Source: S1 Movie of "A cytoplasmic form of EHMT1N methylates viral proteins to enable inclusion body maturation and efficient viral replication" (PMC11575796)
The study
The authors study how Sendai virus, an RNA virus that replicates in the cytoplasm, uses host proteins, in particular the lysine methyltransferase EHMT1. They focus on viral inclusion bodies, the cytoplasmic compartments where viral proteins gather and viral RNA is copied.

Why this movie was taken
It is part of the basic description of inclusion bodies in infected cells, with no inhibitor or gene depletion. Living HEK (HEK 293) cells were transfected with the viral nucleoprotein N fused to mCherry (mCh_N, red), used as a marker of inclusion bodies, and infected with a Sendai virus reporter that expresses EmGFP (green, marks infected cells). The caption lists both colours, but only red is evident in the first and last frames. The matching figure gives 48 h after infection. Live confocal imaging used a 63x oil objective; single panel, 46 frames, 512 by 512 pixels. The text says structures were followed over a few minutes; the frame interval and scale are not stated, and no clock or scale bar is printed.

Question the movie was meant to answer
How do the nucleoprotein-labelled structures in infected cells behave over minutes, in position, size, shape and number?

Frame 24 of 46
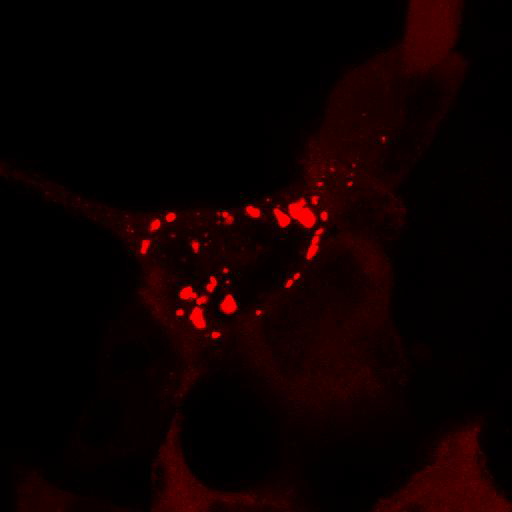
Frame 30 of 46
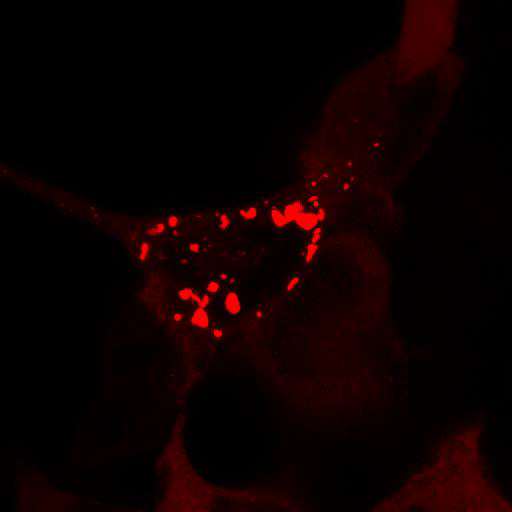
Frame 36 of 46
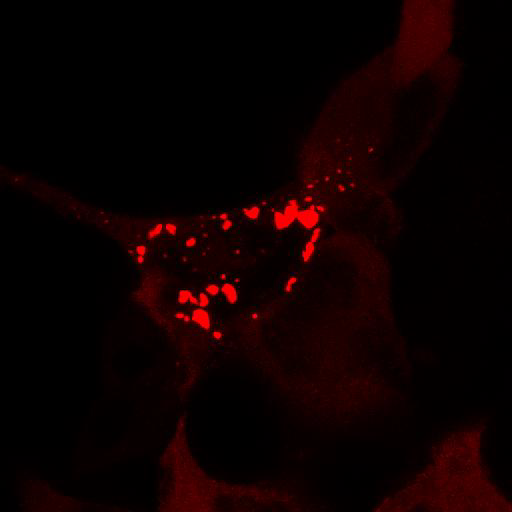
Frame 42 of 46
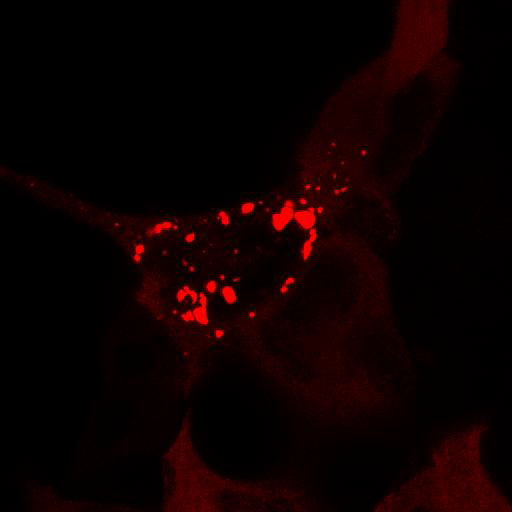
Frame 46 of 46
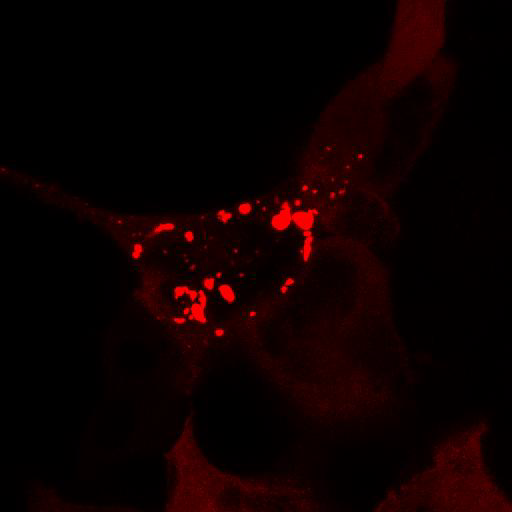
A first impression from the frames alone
The largest body changes partner: it joins one neighbour, then narrows through its own middle. Seen: the largest body becomes continuous with the elongated neighbour around frames 26-27. The waist that then forms (frames 33-41) is not at this new contact but inside the former largest body. Its upper lobe stays with the neighbour, and by frame 46 that mass is rounder. The remaining right-hand part faces it across a narrow junction that neither breaks nor fills in. Established: surface tension in a uniform droplet should widen a fusion neck and round up the merged body. Inference: either an external element (filament or membrane) pinches the body, or the largest body was always two adhering parts (its notch was visible from about frame 7) with an internal boundary. In the second case large inclusions could be composites that trade subunits, which would move viral RNA templates between compartments without full mixing.

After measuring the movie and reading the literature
Viral compartment joins one neighbour while narrowing elsewhere
In one infected cell, the largest Sendai virus compartment joined a neighbour and then, over about three minutes, narrowed almost to a break at a different place, leaving about a third of its visible area on the neighbour's side; this was seen once.

First the limits: this is one body in one cell. What holds or cuts it cannot be tested, because there is one optical plane, clipped signal and no marker of membrane or cytoskeleton.

Sendai virus gathers its nucleoprotein in inclusion bodies, droplets expected to merge and round up. Here the largest does something less simple. Its elongated neighbour joins it at frame 26, when brightness between them jumps from about 105-120 to 239. That neck widens from 5.8 to 11.6 px by frame 34. Meanwhile a second neck, about 10 px away and inside the old largest body, thins from 11.4 px to 1.7 px at frame 38. Before, the two measured 398 and 143 px2; when parted at this threshold, 266 and 312. So about a third of the largest body's visible area ended on the neighbour's side. At an inferred 13 s per frame, this took about three minutes.

A count narrows the claim. Of two large join-then-part episodes, only this one parted away from the join; the other reopened where it had joined, with parts unchanged.

Several measurements go against the first reading. The body lengthened before contact. The bridge may have broken: it vanishes at threshold 200 in frames 39-41 and 45, and blur could make a real gap of one or two pixels look like a dim bridge. The early notch largely filled. Areas do not balance exactly (132 lost, 169 gained), and the body shrank in frames 15-20, so movement in depth plays some part.

The filled notch weakens the idea of two old parts with a boundary, though clipping would hide a seam. Surface tension is not contradicted: the new neck behaved as a liquid neck should. The best account, inferred at about 55%, is a stretched droplet that merged at one end while the other was held or pulled. Fast shape changes in another body make outside loads plausible. An ER tubule at the neck is possible by analogy, but unmarked here.

The paper reports fusion and fission and possible crosstalk, and its Fig 7A arrow points at this pair. It does not say the split lies elsewhere than the join; S2 and S7 Figs do not show the live event. Metapneumovirus inclusions also fuse and split. What remains new is one measured geometry.

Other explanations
1. Two adhering parts with an internal boundary (about 15%). For: notch in frames 6-13; the cut falls inside the old body; the lower-left pair stayed separable parts. Against: notch fills and a single core exists in frames 17-24. Clipping would hide a seam. 2. Local pinching by an ER tubule or filament (about 15%). For: waist stays within about 2 px in frames 27-37; ER tubules cross necks of dividing P-bodies. Against: no marker; a stretched bridge also stays near its middle. 3. Overlap or movement in depth (about 12%). For: single plane; dim bay at frames 26-28; area loss in frames 15-20; inexact area balance. Against: contact neck widens coherently, sharpness steady. 4. Noise, duplicate frames or thresholding (under 3%): rejected for the narrowing and the off-site position; not rejected for whether the final bridge is intact.

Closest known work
Nearest: PMC11575796 (source, opened), same event shown as fusion and fission. Nearest outside: PMC9239117 (opened, passages), human metapneumovirus inclusion bodies fuse and split in live cells, counted over 10 min. What is left as new: only the geometry, one split located away from a fresh join and measured in one body. Also opened (passages): PMC5498545, rabies Negri bodies fuse, round up and deform around crossing vesicles; PMC9524669, tubulin acetylation and vimentin affect parainfluenza 3 inclusion fusion; PMC10088059, ER tubules at necks of dividing P-bodies and stress granules; PMC5601476, RSV inclusions have sub-compartments that exclude N; PMC11392044, PIV5 inclusions fall in number and grow; PMC2881874, Sendai nucleocapsid traffic. None of the passages read describes this off-site split.

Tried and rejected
Waist at the new contact: rejected by position and areas. Off-site splitting as the rule in this cell: not supported, 1 of 2. A persistent early notch: not supported. Interior seam: untestable because of clipping. Bridge that never breaks: undecided. Duplicate frames: none. Bleaching or global focus change: nearly steady. Registration of neighbouring regions gave shifts that differed between regions, so no drift correction was applied. Searches for partner exchange or kiss-and-run in condensates found no match.

